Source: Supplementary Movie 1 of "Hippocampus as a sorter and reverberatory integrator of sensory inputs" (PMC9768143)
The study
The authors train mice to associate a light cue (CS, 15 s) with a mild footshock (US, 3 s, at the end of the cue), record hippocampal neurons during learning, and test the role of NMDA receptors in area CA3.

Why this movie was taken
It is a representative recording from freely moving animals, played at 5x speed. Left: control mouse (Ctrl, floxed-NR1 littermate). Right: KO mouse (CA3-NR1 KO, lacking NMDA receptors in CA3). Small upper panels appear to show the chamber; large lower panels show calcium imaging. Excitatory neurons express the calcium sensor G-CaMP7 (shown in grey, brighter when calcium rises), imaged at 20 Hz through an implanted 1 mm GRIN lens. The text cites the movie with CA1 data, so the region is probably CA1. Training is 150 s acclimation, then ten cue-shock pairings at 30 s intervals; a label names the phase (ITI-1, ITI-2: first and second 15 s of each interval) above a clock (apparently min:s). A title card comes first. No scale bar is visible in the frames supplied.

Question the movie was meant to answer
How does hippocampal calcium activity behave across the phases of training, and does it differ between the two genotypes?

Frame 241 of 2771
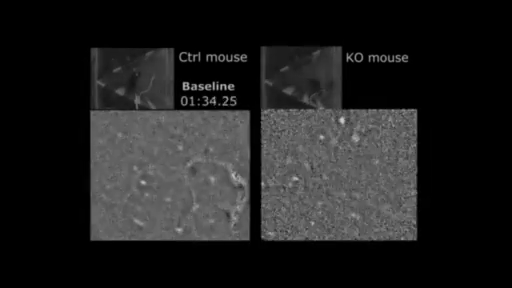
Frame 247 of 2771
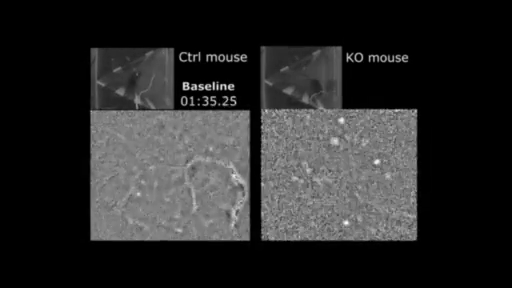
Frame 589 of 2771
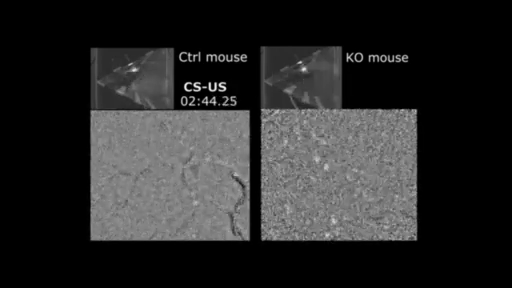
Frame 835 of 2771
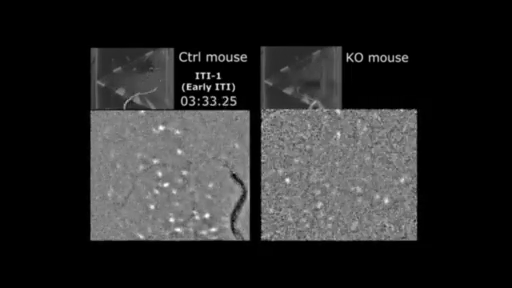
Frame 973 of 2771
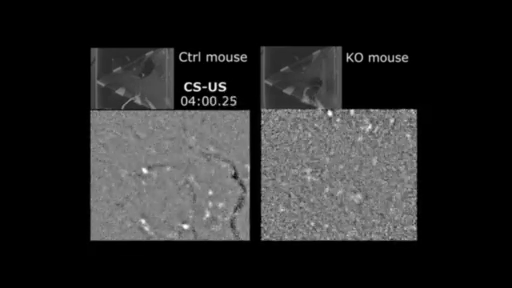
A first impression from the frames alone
Control excitatory neurons go nearly silent around the footshock, then rebound widely. About a dozen control cells are bright with G-CaMP7 at 2:40. Almost none are at 2:44 with the lamp still lit, and many are by 2:56. The same dip appears at 4:14, with about ten cells back at 4:16. My notes recorded a fall in nine of ten trials in the control but no consistent drop in the knockout. An aversive stimulus would usually be expected to excite many cells, and the control runs around some shocks, so simple loss of locomotor drive fits poorly. Shock-recruited interneurons could hold pyramidal cells down and then release them; that is inference. Loss of focus during the startle, or an electrical or frame-processing effect, is the main rival. The genotype contrast is weak because the knockout recording is noisier.

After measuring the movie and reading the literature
Footshock briefly quiets control CA1, then activity rebounds
In the one control mouse shown, about half of the active hippocampal cell sites go quiet during each of ten footshocks and many become active seconds later; the source paper already states this shutdown and plots it in both genotypes.

Mice learned that a light predicts a footshock while excitatory CA1 cells were imaged. The first reader saw control cells go nearly silent around the shock and then return widely, and suspected inhibition absent from the knockout.

What is untested comes first. No interneurons were imaged or silenced, only one mouse per genotype is shown, the other movie has no shock, and raw fluorescence is unavailable. Cause and mechanism cannot be settled from this movie.

The quietening itself is real. Of 222 putative control cell sites, 15.6 were active before the shock, 7.0 during it and 25.0 about three to eight seconds after it. It fell in 10 of 10 trials (p=0.002), and in 8 to 10 of 10 with other time windows. Nearly silent is too strong as a rule: two or fewer sites were active in 6 of 30 shock samples, against none of 467 others. Seven of ten trials kept six or more sites on average. The rebound exceeded the pre-shock level in 8 of 10.

Could the image simply have gone out of focus? Vessels show displacement in a few trials. But a focus loss would tend to bring the same cells back, and only 16 of 190 quieted sites returned within three seconds, no more than other sites. Large-vessel contrast held. Head-fixed cue-only imaging shows a smaller, non-significant fall at matched times (7 of 10 trials), so a minor contribution of the cue remains possible.

The paper already reports the result. It says the shock 'immediately and completely shut down' cue-responsive and Test-CS-responsive cells, and Fig. 3a,c plots the trough and rebound. Test-CS cells were chosen from a later session, so their trough is not a product of selection. Its model figure draws the same sequence. A mainly neural cause is about 85% likely.

The genotype claim needs narrowing. In this pair of mice the control dips more than the knockout (p=0.006 by trial), and knockout sites fall in only 4 of 10 trials, although its brightest sites fall in 7 of 10. Across 11 knockout mice the trough is present, only less deep (P=0.004 and 0.011), with a weaker rebound.

Outside this study, air puffs inhibit 24% of CA1 pyramidal cells while exciting interneurons, and a prolonged post-shock CA1 rise is known. Shock-recruited inhibition is therefore plausible but inferred. Nothing substantive is left as new.

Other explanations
Defocus or startle displacement: about 8% as main cause. For: relief at +12/13 s in trials 3, 4, 5, 8 (by eye). Against: the return test; deep dips in trials 1, 9, 10 with little relief; large-vessel contrast does not fall; ordinary movement does not lower activity (18.4 against 17.9 sites), though it is gentler than a shock response.
Neuropil brightening that lowers local contrast: about 4%. Movies are band-pass filtered before dF/F (Supp. Fig. 2), so this cannot be tested here.
Electrical or frame-processing artefact: about 3%. Some shock samples keep 10 or more active sites and background texture is unchanged.
Loss of locomotor drive: weak. The mouse is mostly still before and moves during the shock; motion and activity correlate positively elsewhere (rho 0.22).
Cue or lamp effect: the dip occurs with the lamp still lit; cue-only imaging gives a smaller, non-significant fall (7/10). It may contribute to the fall and, at lamp-off, to the rebound.

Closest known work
PMC9768143 (opened, the source): same experiment; states and plots the same shutdown and rebound, by response class and in both genotypes. Nothing substantive is left as new.
PMC10611787 (opened): nearest independent result. Air puff inhibits 24% (200/851) of CA1 pyramidal cells (latency 0.63 s, duration 1.58 s), activates another subgroup and activates 55/216 interneurons quickly. Same: aversive suppression alongside activation. Differs: electrophysiology, head-fixed, brief puff, smaller inhibited share.
PMC10875141 (opened): photometry shows a prolonged CA1 rise after footshock in trace conditioning. Same: post-shock rise. Differs: bulk signal; I saw no during-shock dip in the passages read.
PMC9769025 (abstract only): says somatostatin interneuron activity during aversive stimulation is needed for contextual fear memory; indirect support for the mechanism.

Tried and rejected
Plain blob count: included vessel edges, 7/10 trials. Ridge-based relief score: it rises with bright cells and their halos, so it is no focus measure; its correlation with the dip (rho 0.85) is disregarded, though taken at face value as sharpness it would have favoured defocus. Search for shock-preferring sites: none singled out. Identity of rebound cells: trial-to-trial correlation 0.02 and pre/rebound overlap near chance, too noisy to interpret as new recruitment. Knockout lacks the dip: rejected on Fig. 3a,c, although the movie's two mice do differ.

